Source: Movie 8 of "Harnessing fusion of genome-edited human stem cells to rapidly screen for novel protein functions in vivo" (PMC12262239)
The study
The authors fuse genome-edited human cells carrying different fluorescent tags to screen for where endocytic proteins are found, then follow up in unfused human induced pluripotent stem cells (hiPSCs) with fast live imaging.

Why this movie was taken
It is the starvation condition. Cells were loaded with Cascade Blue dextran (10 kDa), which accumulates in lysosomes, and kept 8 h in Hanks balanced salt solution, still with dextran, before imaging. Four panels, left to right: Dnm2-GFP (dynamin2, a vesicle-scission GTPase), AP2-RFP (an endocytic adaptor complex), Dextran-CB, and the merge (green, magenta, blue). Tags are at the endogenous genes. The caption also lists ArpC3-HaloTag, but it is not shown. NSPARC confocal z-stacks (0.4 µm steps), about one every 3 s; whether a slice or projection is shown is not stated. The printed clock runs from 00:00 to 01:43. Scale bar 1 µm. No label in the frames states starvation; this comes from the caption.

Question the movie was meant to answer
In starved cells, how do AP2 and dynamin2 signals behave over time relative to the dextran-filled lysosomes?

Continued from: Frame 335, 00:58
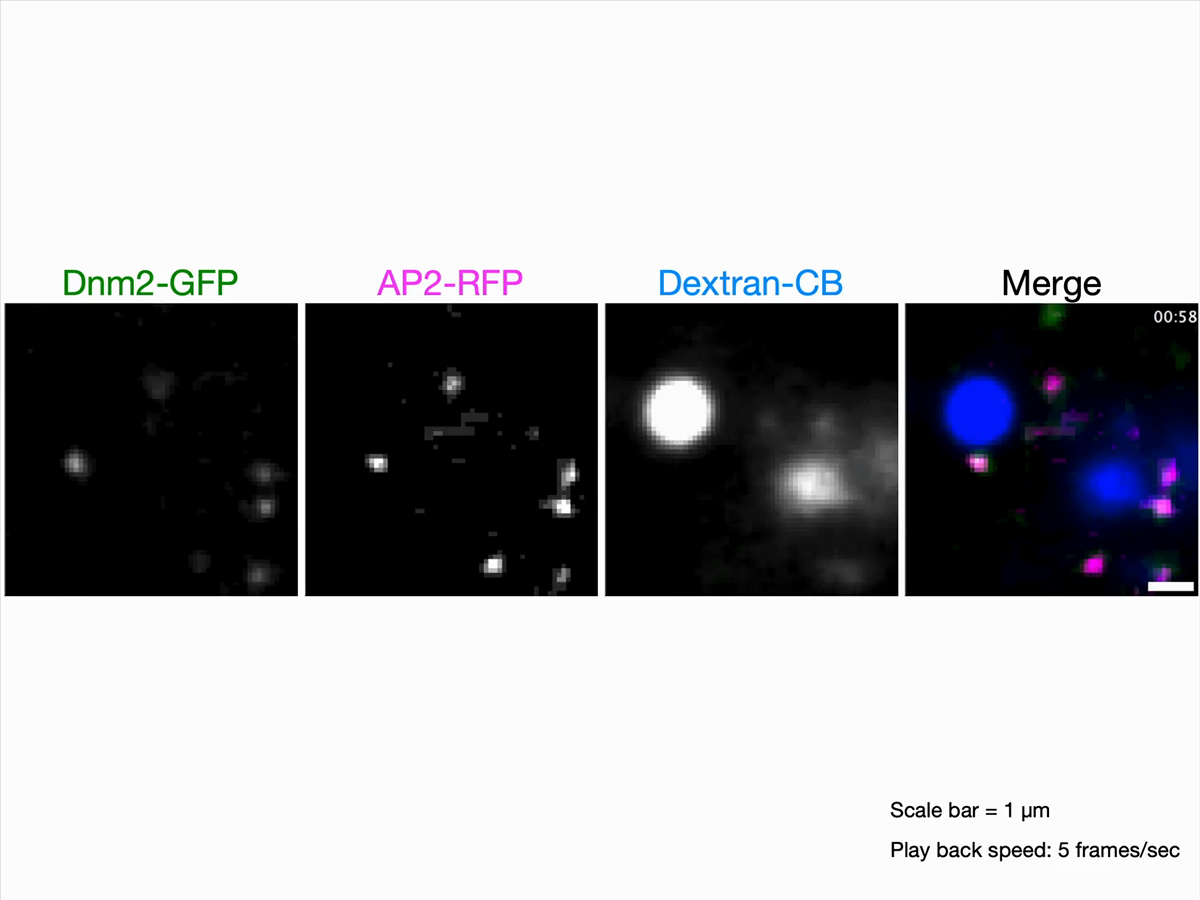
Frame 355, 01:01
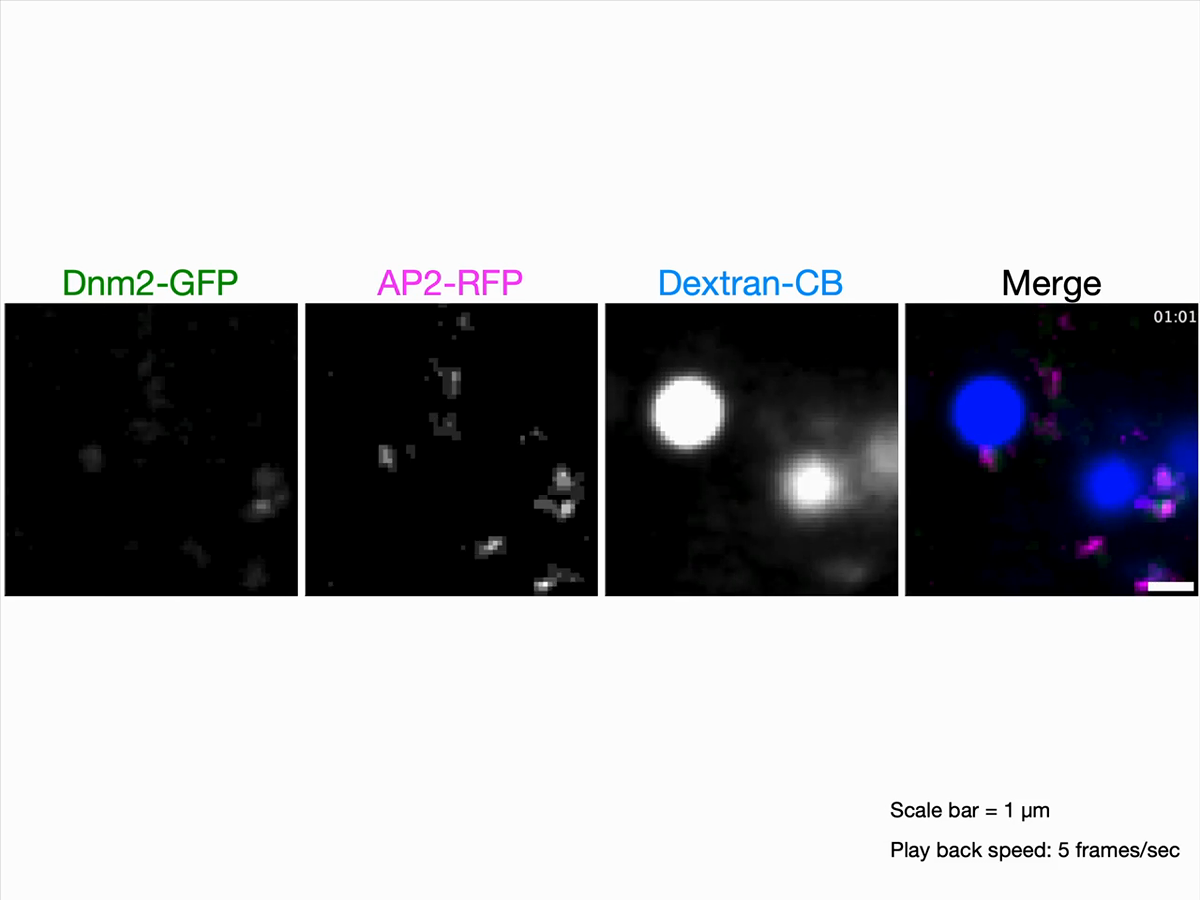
The larger lysosome and its AP2/dynamin2 punctum touch again, and dynamin2 then drains from the site faster than AP2. The punctum returns to the rim by 00:59, so my departing-bud reading at 00:58 no longer holds. From 00:59 to 01:01 its dynamin2 falls to about a quarter while AP2 falls by half. The long-lived punctum beside the smaller lysosome keeps its dynamin2, so that loss is local; AP2 weakens and scatters elsewhere too, so the AP2 loss is not. Dynamin2 could be leaving after a cut, but no dextran-containing bud separates and AP2 stays at the rim.

Movement gives only a weak case for attachment. The lysosome shifts about 0.2 µm along by 01:01, while the punctum shifts about 0.15 µm, partly in that direction and partly outward. The smaller lysosome and the paired puncta beside it stay almost still, so stage drift is unlikely. A tethered carrier or a coat on the lysosome would fit, as would a chance contact. At 01:00 AP2 lies nearest the rim and dynamin2 slightly farther out, the reverse of a dynamin collar at a bud's neck, although the offset is near the resolution limit.

The smaller lysosome becomes rounder and sharper, suggesting its earlier broadening was partly a focus effect rather than budding.

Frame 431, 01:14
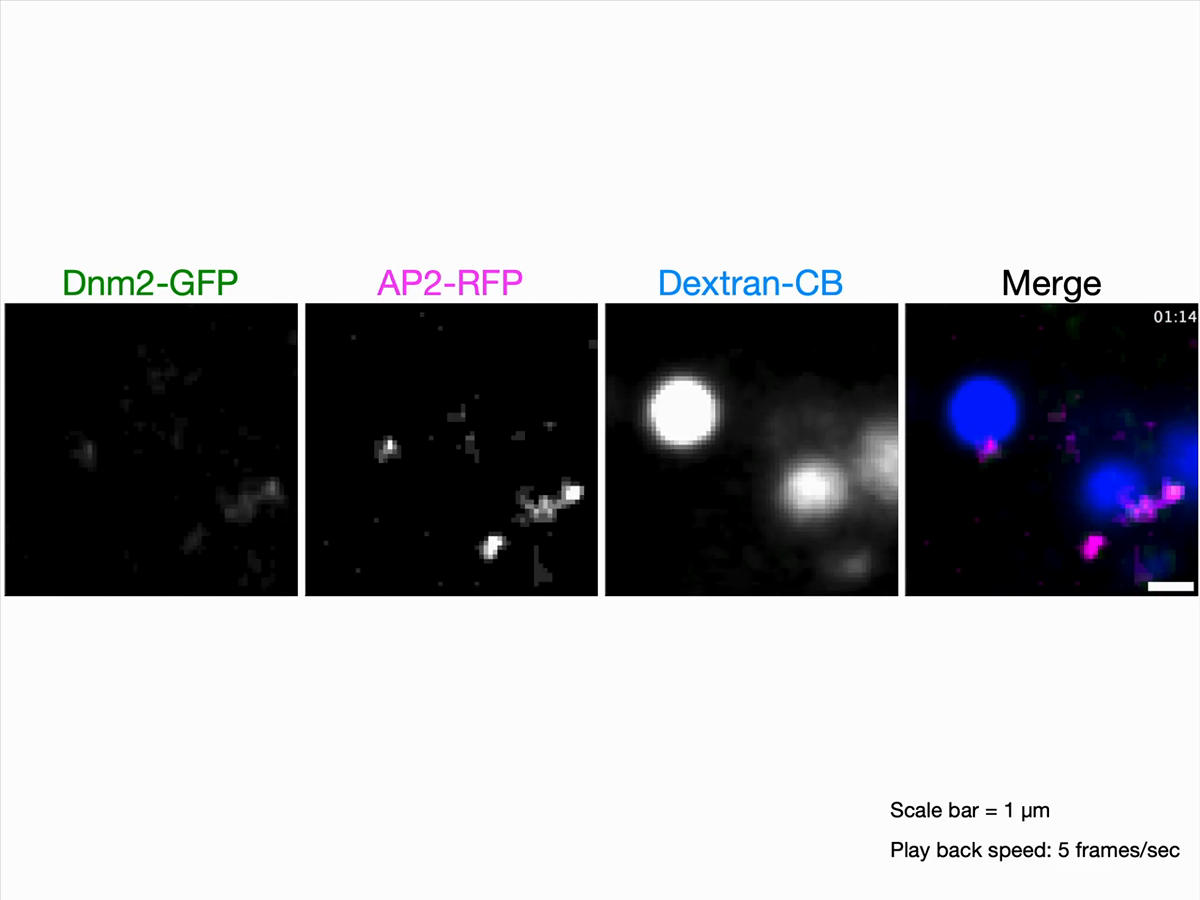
The larger lysosome keeps an AP2 punctum at its rim throughout, its most durable contact so far, at roughly 15 s since 00:59. The lysosome only wobbles by about 0.1 µm, so this shows persistence but gives little new test of shared movement. AP2 fluctuates and recompacts by 01:14, while dynamin2 stays weak and no dextran-containing bud leaves. A stalled coat or tethered carrier fits better than completed scission; a plasma-membrane pit that stays put could also fit.

Beside the smaller lysosome, the paired puncta crowd together by 01:06, then spread into an AP2 chain about 1.4 µm long, with diffuse dynamin2 along it. Its inner end reaches the dextran rim by 01:12–01:14. A reformation tubule is possible, but its origin in separate puncta favours clustered coats or carriers, and the lysosome's dimming and broadening at 01:12 suggests a focus change.

A separate AP2 spot nearby compacts and brightens from 01:06 with only faint dynamin2, as a coat before dynamin recruitment would.

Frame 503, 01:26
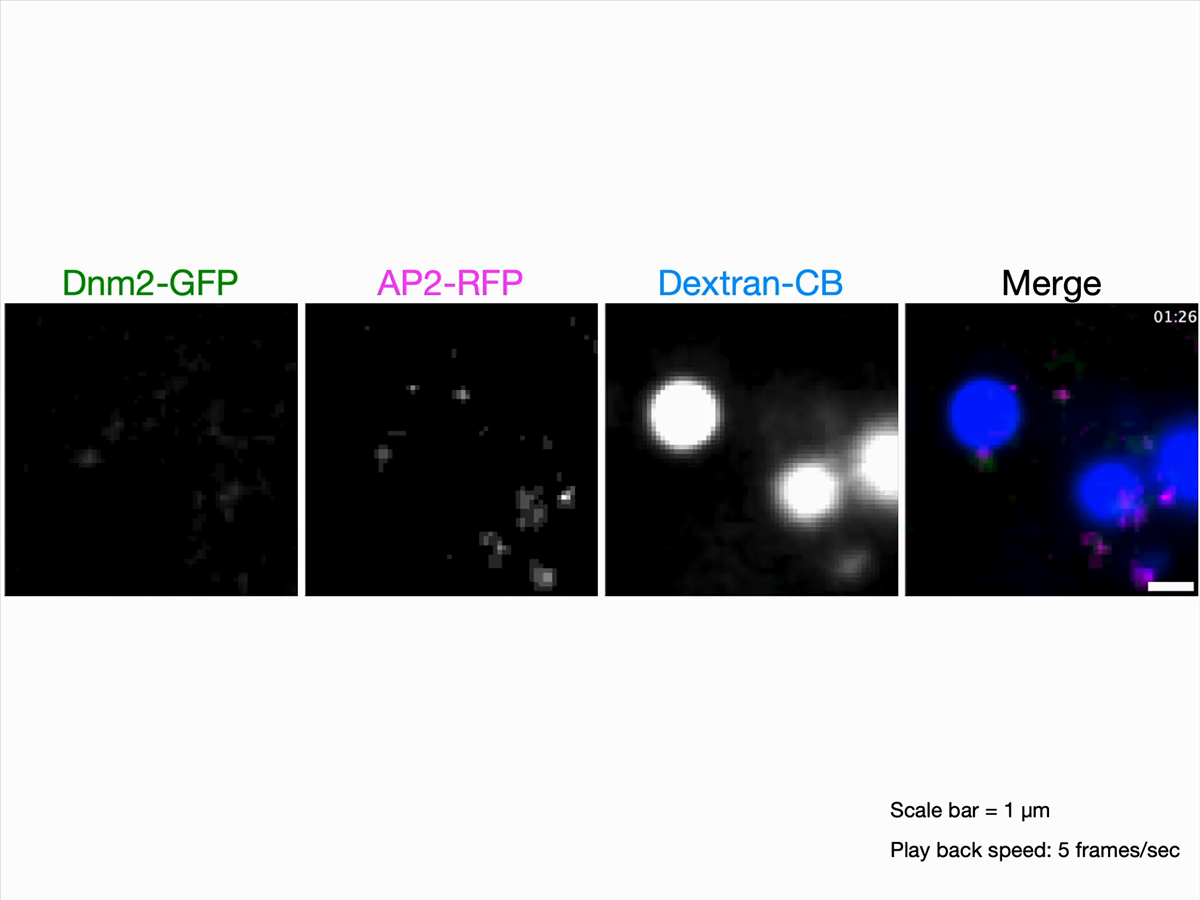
The larger lysosome keeps AP2 at its rim for about 27 s since 00:59, making a passing contact less likely, though a plasma-membrane pit that stays put would still fit. The AP2 spot stays compact until 01:22, nearly vanishes at 01:23, rebounds by 01:25 and dims again at 01:26. Weak dynamin2 rises at 01:25–01:26, overlapping and just beyond the AP2. Rising dynamin2 as AP2 falls could mark a late coat, but AP2 has already recovered once here, it weakens elsewhere too, and no dextran-containing bud leaves.

Beside the smaller lysosome, the AP2 chain breaks up: its inner part gathers into a bright spot overlapping the dextran edge by 01:20, then spreads again, while its outer punctum fluctuates separately. That favours clustered coats or carriers over a reformation tubule. At the other side of the dextran-filled neighbour, dynamin2 flashes at its rim at 01:24 almost without AP2.

The nearby AP2-rich spot fragments without a dynamin2 peak, weakening my reading of it as a coat awaiting dynamin. Diffuse AP2 beside a faint, small dextran compartment condenses by 01:26, a possible early coat there.

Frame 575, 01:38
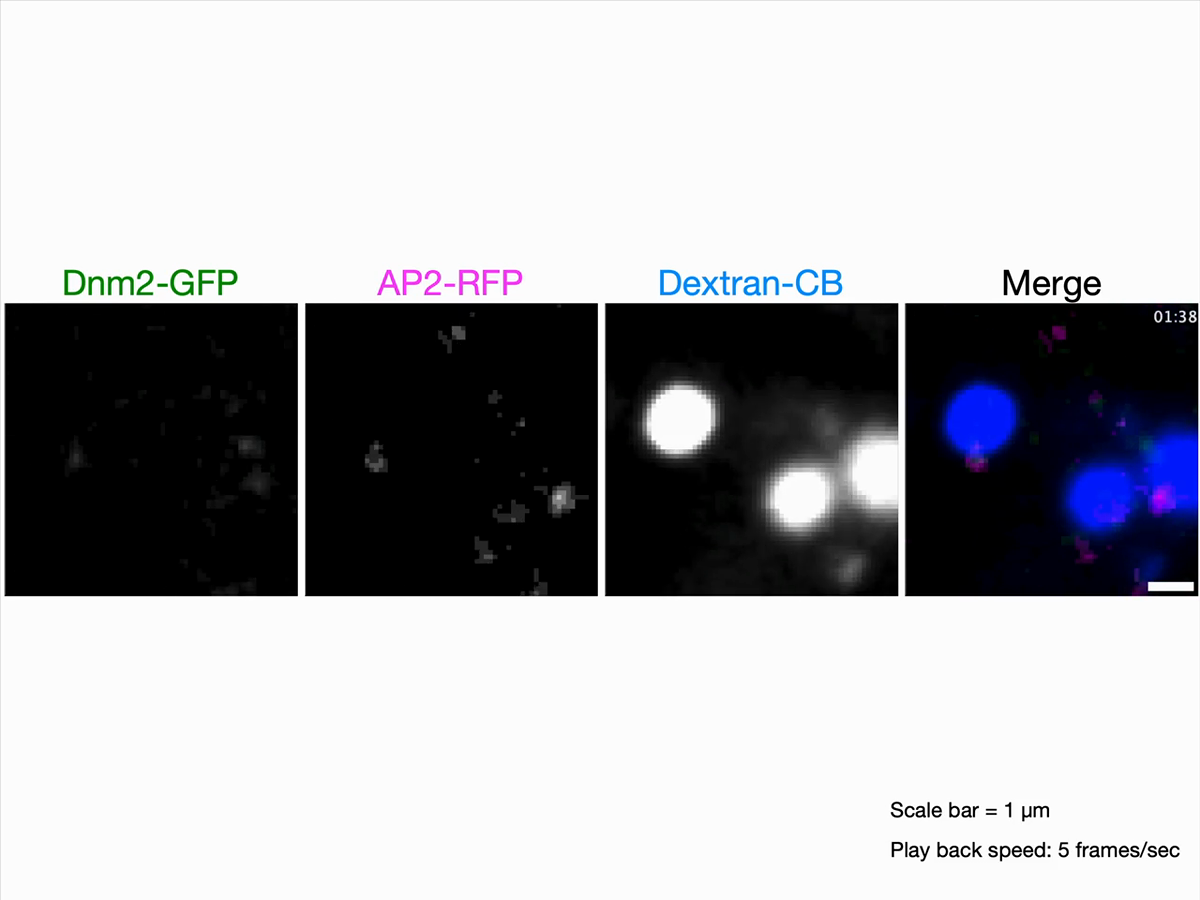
The larger lysosome keeps its AP2 punctum for about 39 s since 00:59, and my late-coat reading at 01:26 no longer holds because AP2 rebounds instead of continuing to fall. It regathers at 01:28, is compact and bright from 01:30 to 01:33, then spreads again, while dynamin2 stays weak and no dextran-containing bud leaves. A stalled coat or tethered carrier still fits. Lysosome and punctum move together by about 0.1–0.2 µm, but the other dextran compartments shift similarly, so drift of the whole field, not attachment, probably explains this.

AP2 and dynamin2 now favour different sides of the smaller lysosome's dextran-filled neighbour. AP2 scatters repeatedly between the two compartments, and by 01:38 its brightest spot lies at the neighbour's rim. Dynamin2 gathers about 1.2 µm away on the far side of the junction, at the same neighbour's rim, at most time points since 01:32 and with almost no AP2. The AP2 spot could be an early coat or an overlapping plasma-membrane pit; the dynamin2 patch would have to be doing something other than following an AP2 coat, or belong to a carrier lying alongside.

The possible early coat beside the faint small compartment dims, brightens at 01:34, then nearly disappears without a dynamin2 peak, so its assembly was not sustained or it moved out of focus.

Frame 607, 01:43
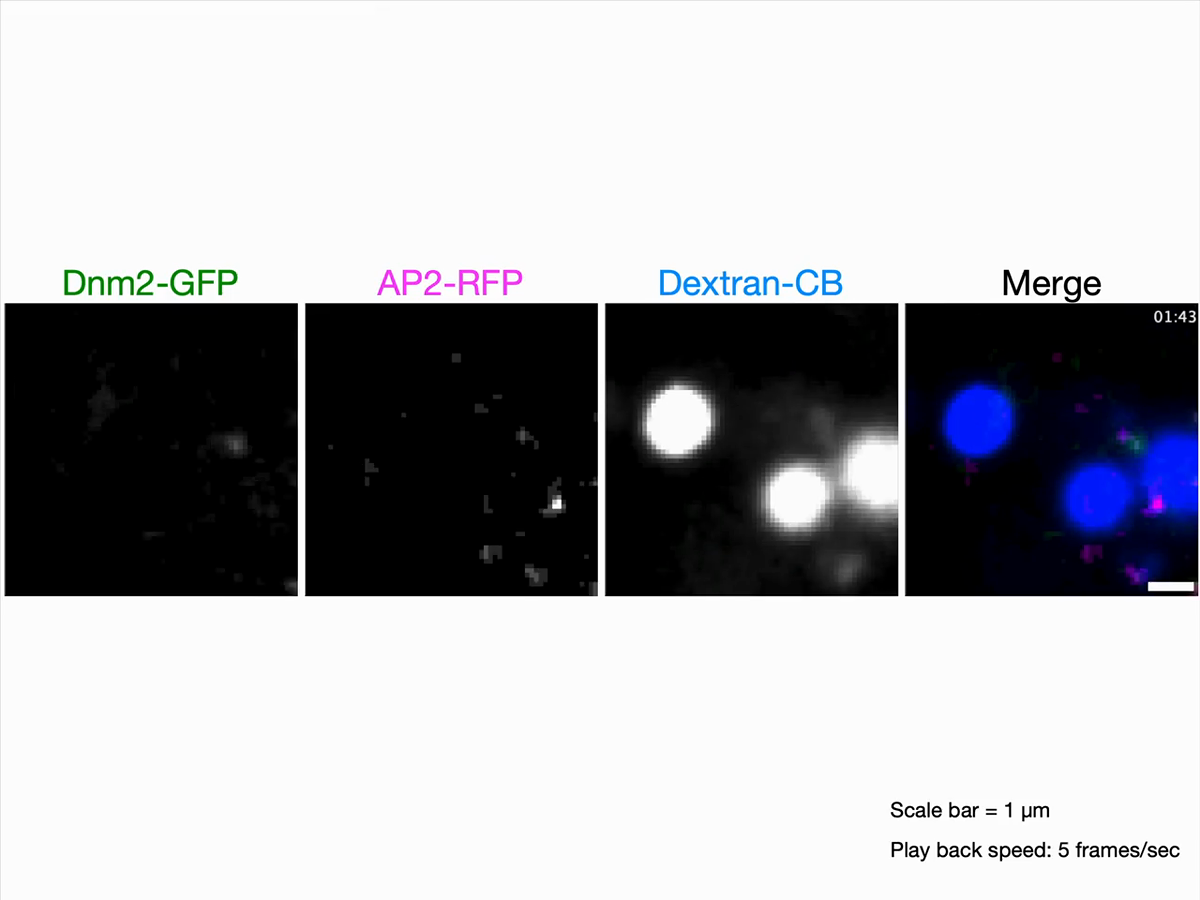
The larger lysosome and its long-lived AP2 punctum come apart as the movie ends, weakening the case for a stalled coat fixed on that organelle. AP2 shrinks at the rim by 01:39 and nearly vanishes at 01:40. A compact spot at 01:41–01:42 lies about 0.4 µm beyond the rim while the lysosome hardly moves, and only traces remain by 01:43. With dynamin2 absent and no dextran seen in the spot, a loosely tethered carrier or a nearby plasma-membrane pit fits better than scission of a lysosomal bud.

Dynamin2 makes its strongest stand at the rim of the dextran-filled neighbour. The patch there roughly doubles at 01:40 and remains the brightest dynamin2 in view to the end, with only a faint AP2 spot beside it. AP2 instead tightens into a small bright spot 1.2–1.4 µm away at the same organelle's rim. The two proteins are therefore not meeting in one coat; dynamin2 may serve another membrane event here, or mark a carrier pressed against the organelle. AP2 regathers beside the faint small compartment from 01:40, again without clear dynamin2.

Across the movie, the starved cell's AP2 and dynamin2 repeatedly meet dextran-filled lysosomes, sometimes for tens of seconds, but completed lysosomal budding is never resolved.

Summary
Starved cells digest their contents in lysosomes, which dextran marks here. AP2 normally gathers cargo and clathrin into coats at the plasma membrane, and dynamin2 cuts the bud neck; other work implicates both in rebuilding lysosomes after autophagy (PMC7773396, PMC8632344).

At 00:00 a double-positive punctum sits at the larger lysosome's rim, but the two part within 2 s. A smaller dextran compartment arrives by 00:12, meets an AP2/dynamin2 punctum at 00:16 and briefly moves with it to 00:18. It backs away at 00:21–00:22 and is gone by 00:24, probably out of focus, while the punctum remains. At 00:54 dynamin2 gathers at the larger lysosome's rim and peaks at 00:56; AP2 peaks about 3 s later. Dynamin2 then mostly leaves, while AP2 stays, fluctuating, until about 01:39 and appears off the rim at 01:41–01:42. Another double-positive punctum beside the smaller lysosome persists for about a minute before joining a shifting AP2 cluster. From about 01:32 dynamin2 gathers with little AP2 at the rim of a neighbouring dextran compartment and lasts to the end. No dextran-containing bud is seen separating.

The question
The movie answers partly. AP2 and dynamin2 form dynamic puncta that repeatedly touch or overlap dextran-filled lysosomes, for seconds to about 45 s by the printed clock (00:00, 00:16–00:18, 00:54–01:39). Lysosomes and puncta also move independently (00:02–00:06, 00:22–00:24), and similar puncta occur away from dextran. Proximity is therefore clear, but recruitment to lysosomal membrane, scission and reformation are not. Without a membrane marker or known optical section, nearby plasma-membrane pits and carriers remain possible. Companion movies of dextran-loaded cells whose captions do not mention starvation (Movies 6 and 7, called a formation and a visitor event) also show both proteins meeting dextran compartments, so such contacts are probably not unique to starvation; their frequency cannot be compared from single examples. The stated 3 s interval disagrees with the roughly 1 s clock steps, so durations could be about three times longer.

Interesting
First, dynamin2 precedes AP2 at the larger lysosome, and AP2 then outlasts it (00:54–01:39). This reverses the usual order at plasma-membrane pits. It could be a dynamin-bearing carrier, a stalled coat or an unusual assembly. I am fairly confident of the order in this one event, but not of attachment, because the punctum's small steps hardly follow the lysosome's. Aligning many rim events, with clathrin and LAMP1 labels and acute dynamin inhibition, would test it.

Second, dynamin2 also gathers with little AP2: about 0.7 µm from the larger lysosome (00:30–00:41) and at the neighbouring compartment's rim (mainly 01:32–01:43). Dynamin2 may act there without AP2, perhaps with actin; confidence is moderate for the pattern, low for the cause. The ArpC3 channel, which is not shown, would be a direct test.

Third, AP2 and dynamin2 fade through the whole movie, both to about a quarter to a third of their starting signal, whereas the smaller lysosome and its neighbour brighten mainly after about 01:18. The fading starts too early to be explained by that later change in focus or position, so bleaching probably contributes, and late losses of AP2 should not be read as uncoating. Bleaching controls and the original z-stacks would settle this.

